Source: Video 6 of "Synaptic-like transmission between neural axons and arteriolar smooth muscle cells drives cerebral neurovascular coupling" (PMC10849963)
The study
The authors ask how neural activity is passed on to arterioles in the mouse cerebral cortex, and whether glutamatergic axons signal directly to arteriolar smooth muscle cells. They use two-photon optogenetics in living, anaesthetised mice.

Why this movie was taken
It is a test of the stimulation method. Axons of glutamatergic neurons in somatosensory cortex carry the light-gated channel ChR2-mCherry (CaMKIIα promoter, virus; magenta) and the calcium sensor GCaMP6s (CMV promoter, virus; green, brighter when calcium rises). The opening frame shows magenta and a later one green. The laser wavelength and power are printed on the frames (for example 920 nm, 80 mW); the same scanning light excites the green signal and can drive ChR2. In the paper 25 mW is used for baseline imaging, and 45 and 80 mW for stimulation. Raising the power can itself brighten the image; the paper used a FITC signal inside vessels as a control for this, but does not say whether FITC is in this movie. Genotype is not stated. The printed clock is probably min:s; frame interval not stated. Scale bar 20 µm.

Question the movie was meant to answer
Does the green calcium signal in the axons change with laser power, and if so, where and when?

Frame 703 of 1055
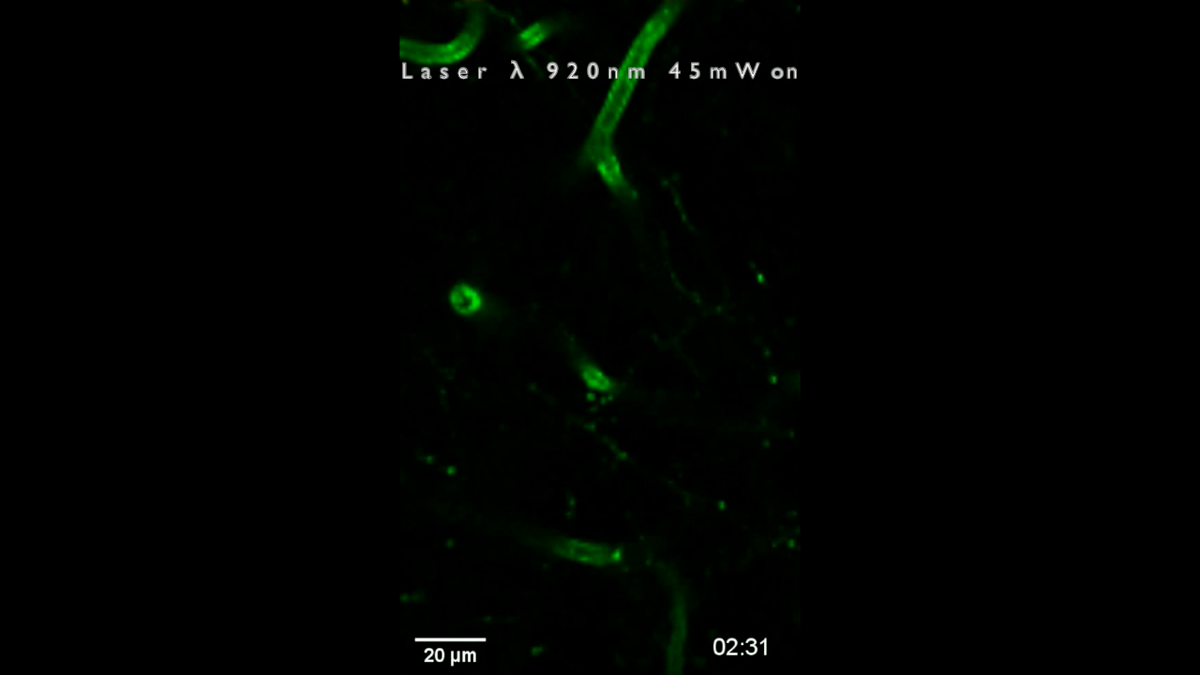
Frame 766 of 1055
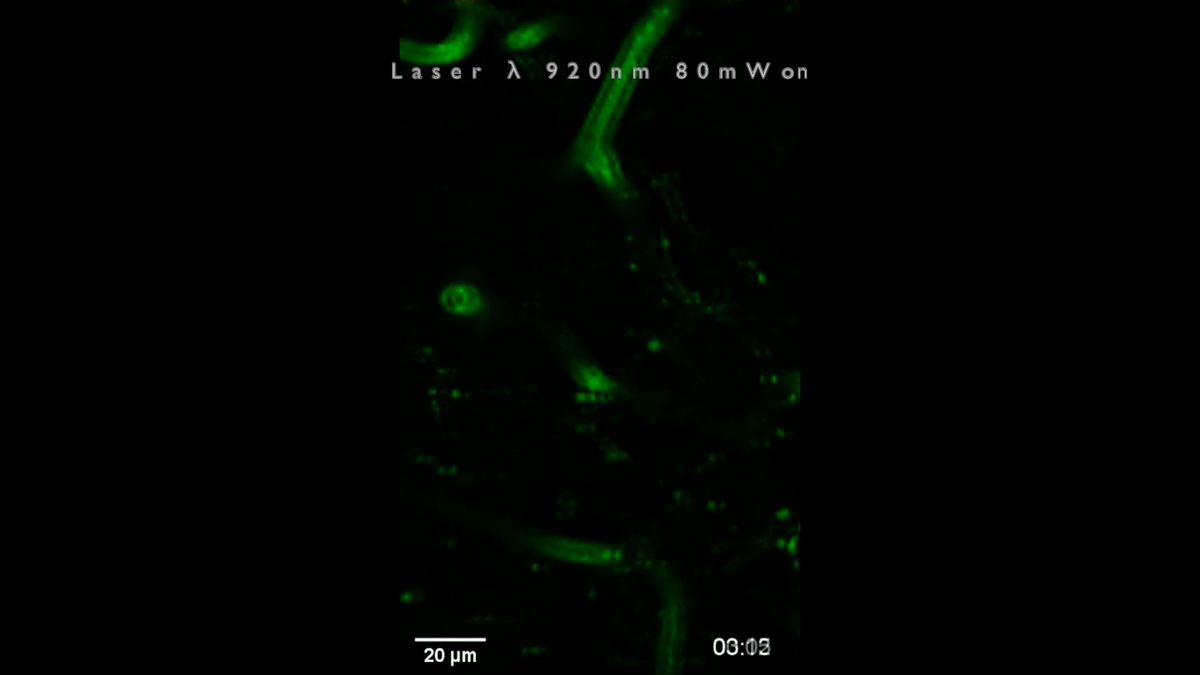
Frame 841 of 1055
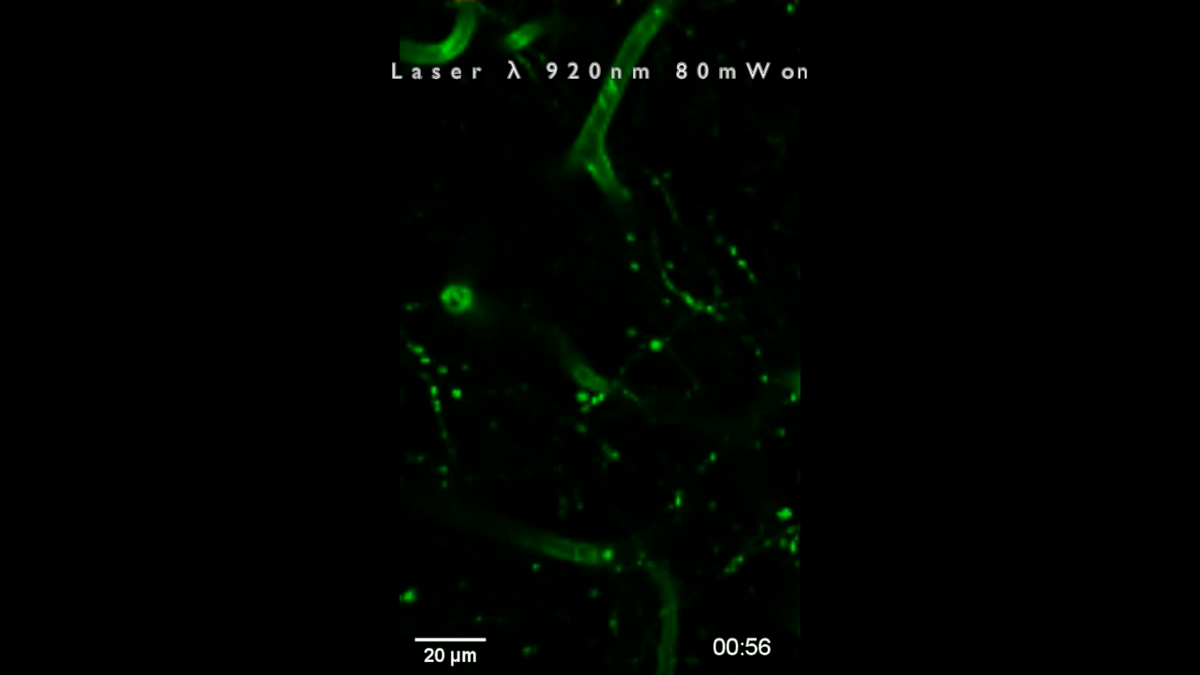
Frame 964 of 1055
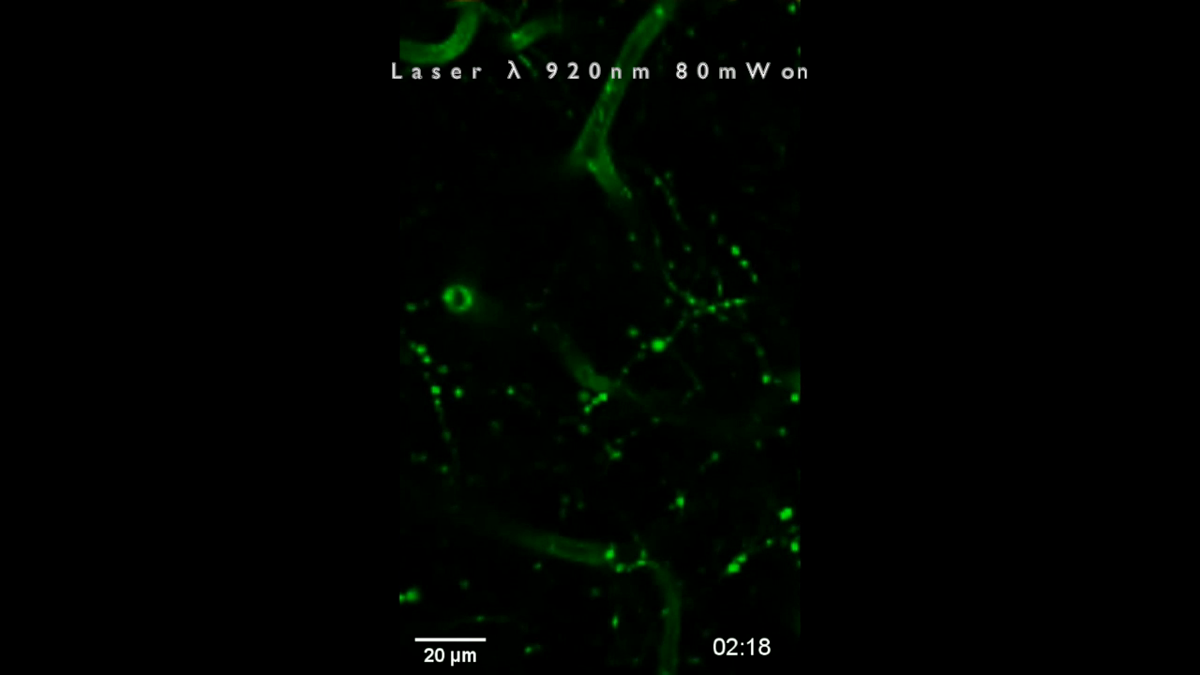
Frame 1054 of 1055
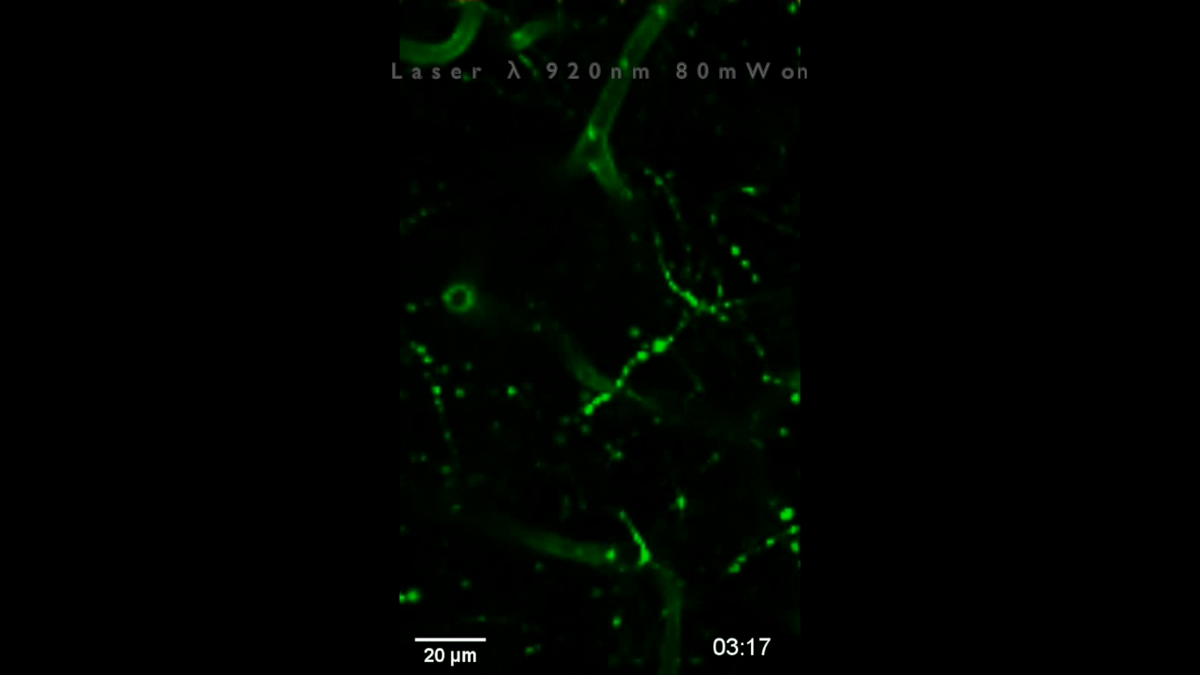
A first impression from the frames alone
One axon that skirts a capillary twice lights bead by bead and shaft over 30-40 µm, nearly two minutes apart, at constant power. Seen: between episodes this fibre is a string of separate beads. At about 01:22-01:25 (frame 886) and again at 03:17 (frame 1054) the thin stretches between beads also light up. The same segment, including the bead row against the capillary, takes part both times. Vessels dim across this interval, so extra excitation does not explain it. Notes found little ChR2-mCherry along it apart from the large bead. Inference: these are probably prolonged spike bursts that load the whole axon, possibly driven through the network or from ChR2 membrane outside this plane. The recurring rare, large event in a fibre with little visible channel is not explained by simple local stimulation.

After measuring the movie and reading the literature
One laser-driven axon twice fills with calcium
Under steady strong laser light, one beaded nerve fibre beside a small vessel twice brightened along its visible length of about 40 µm, including the thin stretches between its beads, and in the first of the two episodes the end beside the vessel brightened about 15 seconds before the rest.

What cannot be tested comes first. This movie has no opsin-free axon at 80 mW, no depth stack, no spike blocker and no fast scan, so the cause of the event is untested. A test I could run went against a simple opsin account: onset time along the fibre does not track the mCherry marker once the capillary row is set aside.

What is seen is solid but small: one fibre, one movie, two episodes. An oblique beaded fibre, about 43 µm long in this plane, brightened along beads and thin shaft, peaking at frame 881 and again from frame 1051, where it is still rising when the file ends. At one bead-free stretch the signal went from about 15 grey levels to 99 and 72. Median change in 81 other puncta was near zero, and the side branch, fibre width and position held. Vessels dimmed. A slow drift in focus cannot be ruled out, but it would not give abrupt events in one fibre. In the second episode other fibres nearby were also bright, and the part beyond the large bead joined weakly. So the two episodes are alike, not identical.

The timing differs too. In episode 1 the bead row beside the capillary led the rest by about 15 s. In episode 2 it led mid-fibre by under one frame. Order along the fibre was positive in all 72 settings for every window, but those settings overlap; it was strong in episode 1 (median about 0.93), weaker for its final step alone (0.71) and for episode 2 (0.54-0.75). At 45 mW, short pieces of this fibre lit alone.

The first reader inferred prolonged bursts not explained by local stimulation. The row and the large bead both overlie dense mCherry, so local stimulation is not excluded, but shared position in one plane does not put the channel in this axon. I lean to laser-driven loading near the imaged stretch, possibly ending in a burst (45%), with bursts alone close behind (33%).

The paper already shows axons brightening at 80 mW. Its Supplementary Fig. 12, on this experiment, could not be opened. Shaft calcium with axonal activity is known. Video 7 shows a stimulated axon with beads and shaft lit, and other fibres here show brief events. What remains is one fibre's time course: a modest new case of a known kind.

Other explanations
1. Prolonged spike bursts, driven locally or from elsewhere (the first reader's reading; about 33%). For: bead-plus-shaft filling; in episode 2 row and mid-fibre rose together; the final step of episode 1 took a few seconds everywhere and most positions decayed near frame 885. Against: the 15 s lead in episode 1 and short-stretch events at 45 mW. A slow local ramp followed by a burst fits and is not separable here.
2. Calcium release within the axon or early photodamage (about 13%). For: order in episode 1, partial segments, beads that never return to the early 80 mW level. Against: the shaft recovers in about 10 s; modelled store-release waves in neurons run near 1 µm/ms (PMC6045568). No damage marker in this movie.
3. Overlapping fibres read as one (about 5%). For: the large bead behaves differently and an mCherry fibre ends there. Against: continuous shaft at frame 881.
4. Focus or excitation change (about 4%). For: slow rise in the focus measure. Against: abrupt timing, stable side branch, width and position. Movement of this fibre alone in depth is not excluded.

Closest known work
Nearest: PMC10849963 (opened), the source. Same movie and same claim that 80 mW activates these axons. Left as new: only the along-fibre time course of one fibre.
PMC6664352 (opened, review): GCaMP6s bouton signals grow with stimulation strength and vary more than tenfold between boutons; no slow spread along shaft in the passages read.
PMC4889576 (opened): activity-dependent calcium in axon shafts, in neonatal peripheral nerve and at millisecond scale; states that central axon shafts do this too. So shaft calcium itself is not new.
PMC6045568 (opened): modelled dendritic calcium waves at about 1 µm/ms, far faster.
PMC12831606 (opened): 920 nm GCaMP6s imaging affects opsin (C1V1) responses; same cross-talk, cell bodies.
PMC9441593 (not opened, abstract only): passive spread of depolarisation in axons.

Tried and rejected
Whole-field brightening and in-plane drift: rejected. Display clipping: not reached. "Little ChR2 except the large bead": only partly right; the capillary row also overlies dense mCherry. Identical extent in both episodes: not supported past the large bead. Onset set by mCherry density along the fibre: not supported. Spread speed: fits of 2.6-3.9 µm/s are withdrawn as a property, because the lead is one jump at the row plus a fast step. Capillary spot as trigger: it flickers throughout. Uniqueness: rejected; other fibres show short rod-like events at 977-985 and 1027-1031, one lasting many frames.

